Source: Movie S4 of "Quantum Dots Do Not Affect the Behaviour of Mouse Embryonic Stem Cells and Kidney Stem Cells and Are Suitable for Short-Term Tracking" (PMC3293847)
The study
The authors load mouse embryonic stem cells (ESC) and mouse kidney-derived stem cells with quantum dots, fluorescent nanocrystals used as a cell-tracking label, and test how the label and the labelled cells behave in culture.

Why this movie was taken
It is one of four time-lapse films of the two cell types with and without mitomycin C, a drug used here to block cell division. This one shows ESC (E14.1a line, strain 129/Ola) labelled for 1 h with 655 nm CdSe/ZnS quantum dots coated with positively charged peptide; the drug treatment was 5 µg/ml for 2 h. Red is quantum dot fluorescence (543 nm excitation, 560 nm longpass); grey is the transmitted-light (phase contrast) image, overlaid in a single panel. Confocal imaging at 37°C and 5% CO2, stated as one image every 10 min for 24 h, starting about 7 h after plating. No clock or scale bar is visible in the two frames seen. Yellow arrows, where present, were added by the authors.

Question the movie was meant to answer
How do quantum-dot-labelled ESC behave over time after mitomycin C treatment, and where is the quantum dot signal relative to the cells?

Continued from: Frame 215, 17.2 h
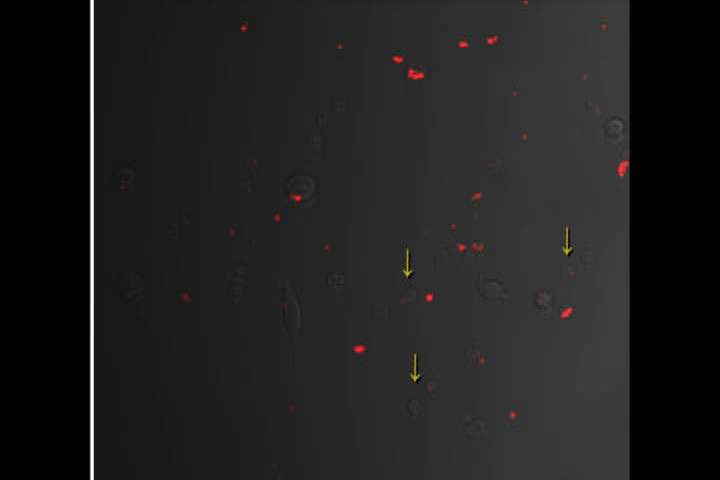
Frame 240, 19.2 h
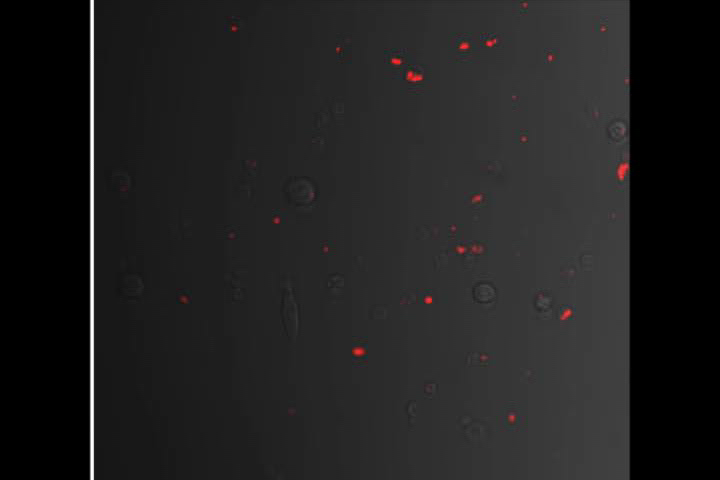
The wave of cell loss pauses, and the surviving mitomycin-treated ESC change shape or turn without dividing. The large, round upper cell gives the best evidence so far that a weakly anchored cell can roll with its label. Its quantum dots stay at one margin until 18.1 h, lie along the lower margin by 18.5 h, and spread as several spots toward the opposite side by 18.9 h. By 19.2 h only a faint trace remains, although the outline persists. Rotation carrying vesicles out of the focal plane fits this sequence; intracellular transport or shedding is possible, but no bright released spot lies beside the cell. The reappearance of separate spots makes lasting vesicle clustering less likely.

The central cell stays irregular until 18.9 h, then rounds up, probably by actomyosin contraction. The spindle keeps its two-ended shape, suggesting firmer adhesion. The remnants do not recover, and the heavily labelled cell's clump stays fixed, as expected of attached remains.

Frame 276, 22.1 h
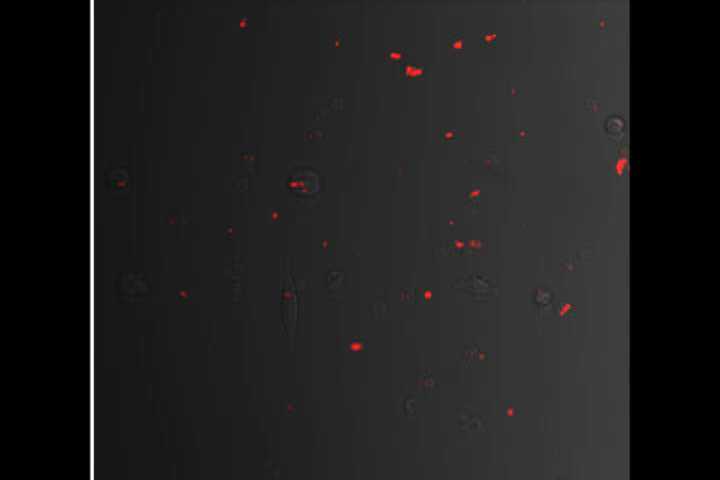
The large, round upper cell did not shed its quantum dots: they were only briefly out of view. Label returns by 19.7 h as a band along its lower margin, becomes a bright streak across one side by 21.1 h, breaks into spots at 21.6 h and forms a short bar near the margin by 22.1 h. Vesicles redistributing as the cell turns fit best; with no aggregate seen entering, fresh uptake is unlikely.

The central cell, round at 19.2 h, flattens from 19.7 h and by 21.6 h tapers at both ends, ending as a broad, low-contrast body. This looks more like real spreading than its earlier single tails, probably through firmer integrin adhesion, though it may still round up. The spindle stays elongated, and a weak spot recurs near its upper end, favouring cell-associated label that shifts in focus.

A free spot arrives by 20.6 h and stays put, probably sticking to the dish. The remnants do not recover, and I see no division.

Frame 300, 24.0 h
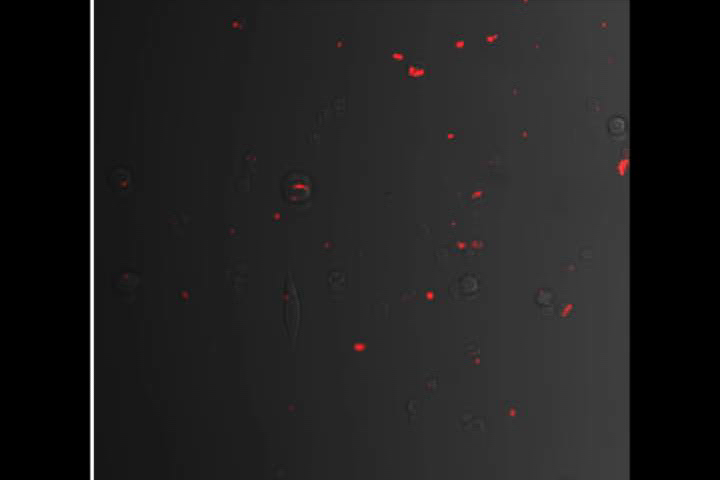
The central ESC gives up its flattened, two-ended shape and is round by 22.7 h, staying so to the end. My suggestion at 22.1 h of real spreading through firmer adhesion was therefore wrong; weak anchorage yielding to actomyosin contraction fits better. The spindle remains the only persistently elongated cell, and its weak spot disappears at 23.0 h but returns, as a focus change would allow.

The large upper cell keeps its quantum dots inside its outline as they rearrange: two short bars at 22.7 h, scattered spots at 23.0 h, then a curved band with a fainter spot below. Vesicles in a turning cell still explain this best. Of two low-contrast cells near the field edge, one carries a spot within its outline throughout, as cell-borne label would; the other shows a weak spot only at the end, so uptake there cannot be claimed.

Most bright aggregates stay put, and the remnants do not recover. Over the whole film I see one probable division, early on, no growing colony and repeated cell loss, as a DNA-crosslinking drug could cause. Survivors can retain label for hours, yet much of the signal lies outside intact cells.

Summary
Mouse ESC normally divide fast and grow as cohesive colonies. After mitomycin C, which crosslinks DNA, these cells formed no growing colony. I saw one probable division, at 3.6–4.1 h: a large cell withdrew its tail, rounded up and was replaced by two smaller cells, only one brightly labelled. Its neighbours stayed in place, but images half an hour apart show no furrow. Most cells stayed round and weakly anchored. They moved, put out tails and rounded up again, probably through actin protrusion followed by actomyosin contraction. Only one spindle cell, two-ended by 13.8 h, stayed elongated to the end.

Quantum dots moved with several cells and rearranged inside their outlines, as expected of endocytic vesicles, although the overlay cannot separate these from surface-bound particles. Small cells were lost from 2.2 h, then at 6.6 and 9.0 h, two more failed at about 10.9 h, and losses peaked at 15–17 h. Most became faint remnants within half an hour. Apoptosis or lysis is likeliest, with detachment possible. The heavily labelled cell beside the small cluster lost its outline by 16.2 h, but its label stayed as a clump.

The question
The movie answers this partly. Treated, labelled ESC remained motile for hours but almost never divided, built no colony and were often lost. Signal lay within or at the edge of a few cells: the heavily labelled cell beside the cluster (10.9 and 14.3 h) and the large upper cell (9.5 and 24.0 h). Many bright spots lay outside any visible cell, from start (0.0 h) to end (24.0 h), some fixed and some drifting. The study's untreated film already starts with larger colonies, which persist and enlarge, so it supports a growth block but is not a matched start. In another mouse ESC line, mitomycin C stopped growth but not label loss: labelled cells fell from 97% to 27% in 72 h (PMC2876065). Retained label here therefore need not mean that blocked division preserves it. Too few cells are labelled, and focus is too variable, to measure retention or separate drug from label effects.

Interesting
1. The heavily labelled cell beside the cluster disappeared while its quantum dots stayed in place (16.2–24.0 h). Dead cells may therefore leave label that passes for living cells or is taken up by others. I am fairly sure of the remnant; transfer was not seen. Test with a membrane marker, a viability dye and co-culture with unlabelled, genetically marked ESC.

2. The large upper cell showed no label at first, spots on and off from 4.1 h, continuous signal from 13.8 h and much brighter signal after 15.7 h, while fixed aggregates held steady. Rotation explains the rearrangements, but the rise could be vesicles coming into focus or late pick-up of free label; I cannot choose. Quantum dots shed by ESC can relabel other cells (PMC2876065). Z-stacks with total signal per cell and a lysosome marker would separate these.

3. One cell became a lasting spindle, and a thin, heavily labelled carrier rounded up at 5.1 h. Either could be ESC or a leftover feeder fibroblast, since the untreated film contains migrating, densely labelled feeders. Stain for Oct4 and a fibroblast marker after filming.

